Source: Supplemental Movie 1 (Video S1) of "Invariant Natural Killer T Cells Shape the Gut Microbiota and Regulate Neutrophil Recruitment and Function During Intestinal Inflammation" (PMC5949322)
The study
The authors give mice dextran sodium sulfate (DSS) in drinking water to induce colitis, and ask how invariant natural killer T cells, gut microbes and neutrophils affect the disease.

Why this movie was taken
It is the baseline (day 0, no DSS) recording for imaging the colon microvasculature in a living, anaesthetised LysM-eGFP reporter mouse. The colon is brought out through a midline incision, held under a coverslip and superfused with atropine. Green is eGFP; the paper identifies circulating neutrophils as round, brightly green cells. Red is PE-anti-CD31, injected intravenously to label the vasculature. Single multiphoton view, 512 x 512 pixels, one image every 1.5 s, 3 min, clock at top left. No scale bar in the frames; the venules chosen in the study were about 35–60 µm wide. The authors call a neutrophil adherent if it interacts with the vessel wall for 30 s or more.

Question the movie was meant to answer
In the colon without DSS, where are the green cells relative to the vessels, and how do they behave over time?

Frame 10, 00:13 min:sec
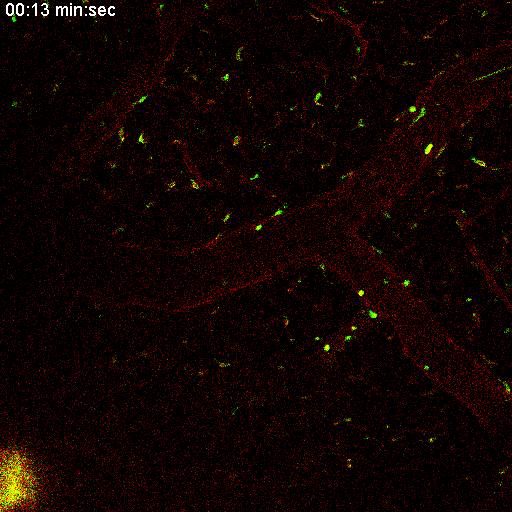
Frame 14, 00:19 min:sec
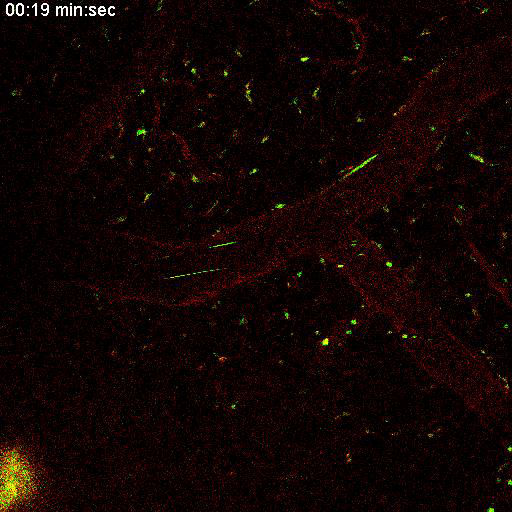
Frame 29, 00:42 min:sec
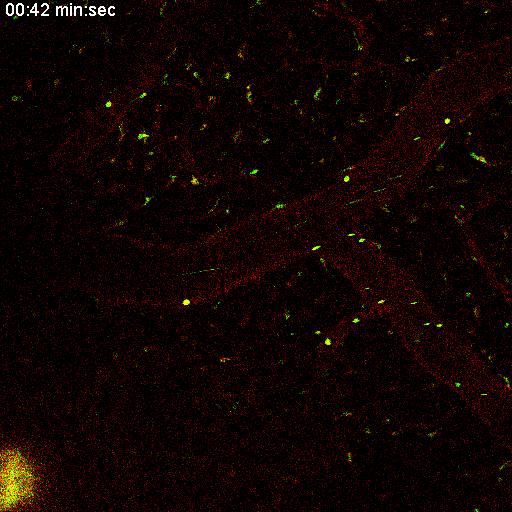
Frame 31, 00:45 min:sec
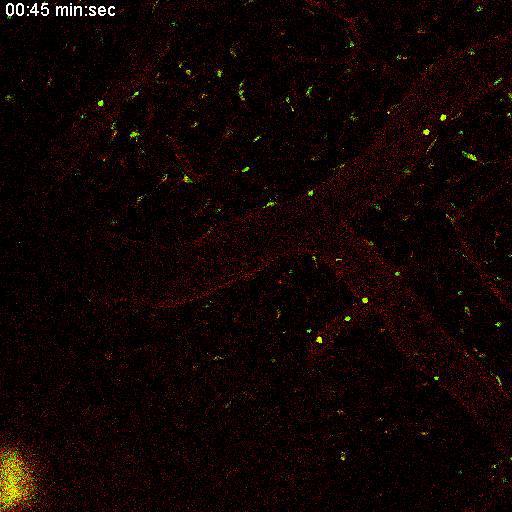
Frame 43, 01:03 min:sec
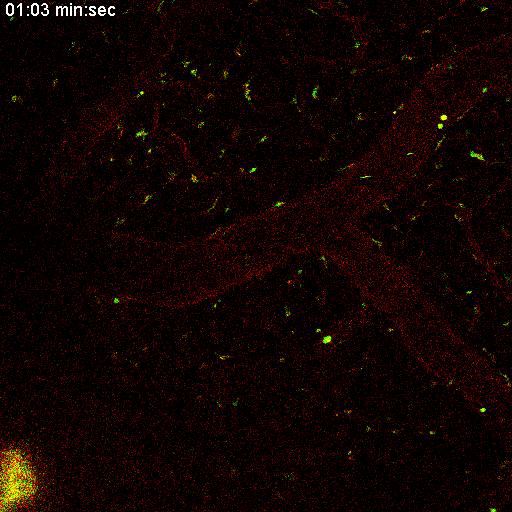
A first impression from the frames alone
Neutrophil wall contacts in the trunk fall almost entirely on one wall, the one fed by the lower limb and side branch. Seen: round bright neutrophils appear repeatedly on the trunk's lower wall (about 00:25, 00:40-00:42, 01:06, 01:27, 01:48, 02:34, 02:54-03:00). The upper trunk wall, also outlined by anti-CD31, mainly shows the stationary elongated eGFP cell and very few passing round cells. Known: merging streams in small venules stay laminar and mix poorly, so each wall can inherit the cells of its own tributary. Inference: much of the apparent rolling here may be inherited margination from upstream rather than local capture, so counts depend on which wall and tributary are scored. Regional differences in endothelial P-selectin, or a tilted focal plane, are alternatives.

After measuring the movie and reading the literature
Slow neutrophils hug one venule wall past confluence
In one untreated mouse colon, where two small veins join, 49 of 51 sightings of slow round neutrophils at the walls of the shared vessel were on the same wall; why is not settled.

Not done first: no z-stack, no flow measurement in each tributary, no selectin stain, no second usable movie, and no cell followed from a limb onto the trunk wall. The cause is therefore inferred.

What is seen is clear. From about 40 px past the fork, slow round neutrophils run along the trunk's lower wall and hardly ever along its upper wall. In equal lengths there were 49 sightings against 3, and 49 of 51 when scored by position across the vessel, in every third of the movie and at three thresholds. Episodes were 24 to 2. Where both walls are sharp it is 35 to 2, and a lower brightness cut gives 38 to 3, so missed dim cells do not explain it there. Further left the upper wall is dimmer and the evidence weaker. These are sightings, not tracked cells. None stays at a site for more than 3 frames, so none is adherent by the authors' rule.

Right at the fork the pattern is absent: 2 to 2.

The proposed cause, cells inherited from the lower limb and side branch, is partly supported. Side-branch cells do move toward the fork. The lower limb's outer wall has more contacts than the upper limb's, 88 to 37, or 63 to 33 without the side-branch mouth. In the lower limb, cells shift toward the side-branch wall after it enters (30:43 to 50:34, p 0.025).

Several measurements go against simple inheritance. The trunk bias is far stronger than the upstream bias (odds ratio 10). The lower wall is almost empty just past the lip. The upper limb has many round cells of its own. Streaks favour the upper wall only 5 to 1 or 9 to 4, too few to show faster flow there. Direction signals in the trunk are weak and single cells could not be tracked. I give unmixed streams plus local slowing 0.45, local capture alone 0.30.

The paper does not split counts by wall in the text read, Figure 5 or Supplemental Figure 9. Figure 5B appears to be this field, cropped so that most of these contacts fall outside. The nearest paper opened shows leukocytes adhering after vessel expansions. What remains new is a wall-by-wall count at one confluence in one mouse. An older study of shear near convergences, cited in a check, was not read. Depth stacks and flow measurements at several confluences would decide.

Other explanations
1. Local capture or low shear on the lower wall past the lip, little inheritance: 0.30. For: gap, then contacts from x < 280; trunk bias exceeds upstream bias. Against: side-branch shift and upstream bias go the same way.
2. Single focal plane or tilt hides upper-wall cells, or takes lower cells out of view at the lip: 0.15. For: one plane; upper wall dims at x < 170. Against: both walls clear at x = 170-265 and still 35:2; lower brightness cut 38:3.
3. Regional endothelial difference (for example P-selectin): 0.07, no stain, cannot be tested here.
4. Raster stretch makes rolling upper cells look like streaks: 0.02; both walls share flow direction and scan.
5. Chance: 0.01 within this field (24 to 2 episodes), but generality is unknown.

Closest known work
Nearest opened: PMC6008471 (passages): two-photon imaging of inflamed pial vessels, leukocytes adhere preferentially after volume expansions, with red cells forcing them to the wall. Same: vessel geometry places contacts. Differs: firm adhesion, inflamed brain, expansions.
PMC2740820 (passages): white cells marginate after sudden expansions and at low shear. Differs: single-inlet microchannels.
PMC6503071 (passages): simulated wall shear varies around the circumference and is lowest at mergers and venules; cites Kim and Sarelius 2003, shear gradients near convergences in vivo (not opened, may contain this). Differs: no leukocytes.
PMC4735796 (passages): 2D simulation of merging red-cell streams with a cell-free region at the confluence. PMC7928530 (passages): tumour cells adhere at bifurcations.
Left as new: a wall-by-wall count of brief slow neutrophil contacts below one venular confluence in uninflamed colon. Ten searches (35 and no more useful hits) found no such count; the searches cover open PMC abstracts only.

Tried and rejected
Tracking of single lower-wall cells failed: spacing and travel per 1.5 s are similar, and displacements did not beat shuffling. The claim for the whole trunk was narrowed, because the first 45 px show 2:2. The idea that missed dim cells explain the upper wall was rejected at the sharp stretch (38:3 at the lower cut). A flux comparison from streaks was dropped: too few streaks and an assumed scan rate. Video 2 was locally registered but could not be scored.

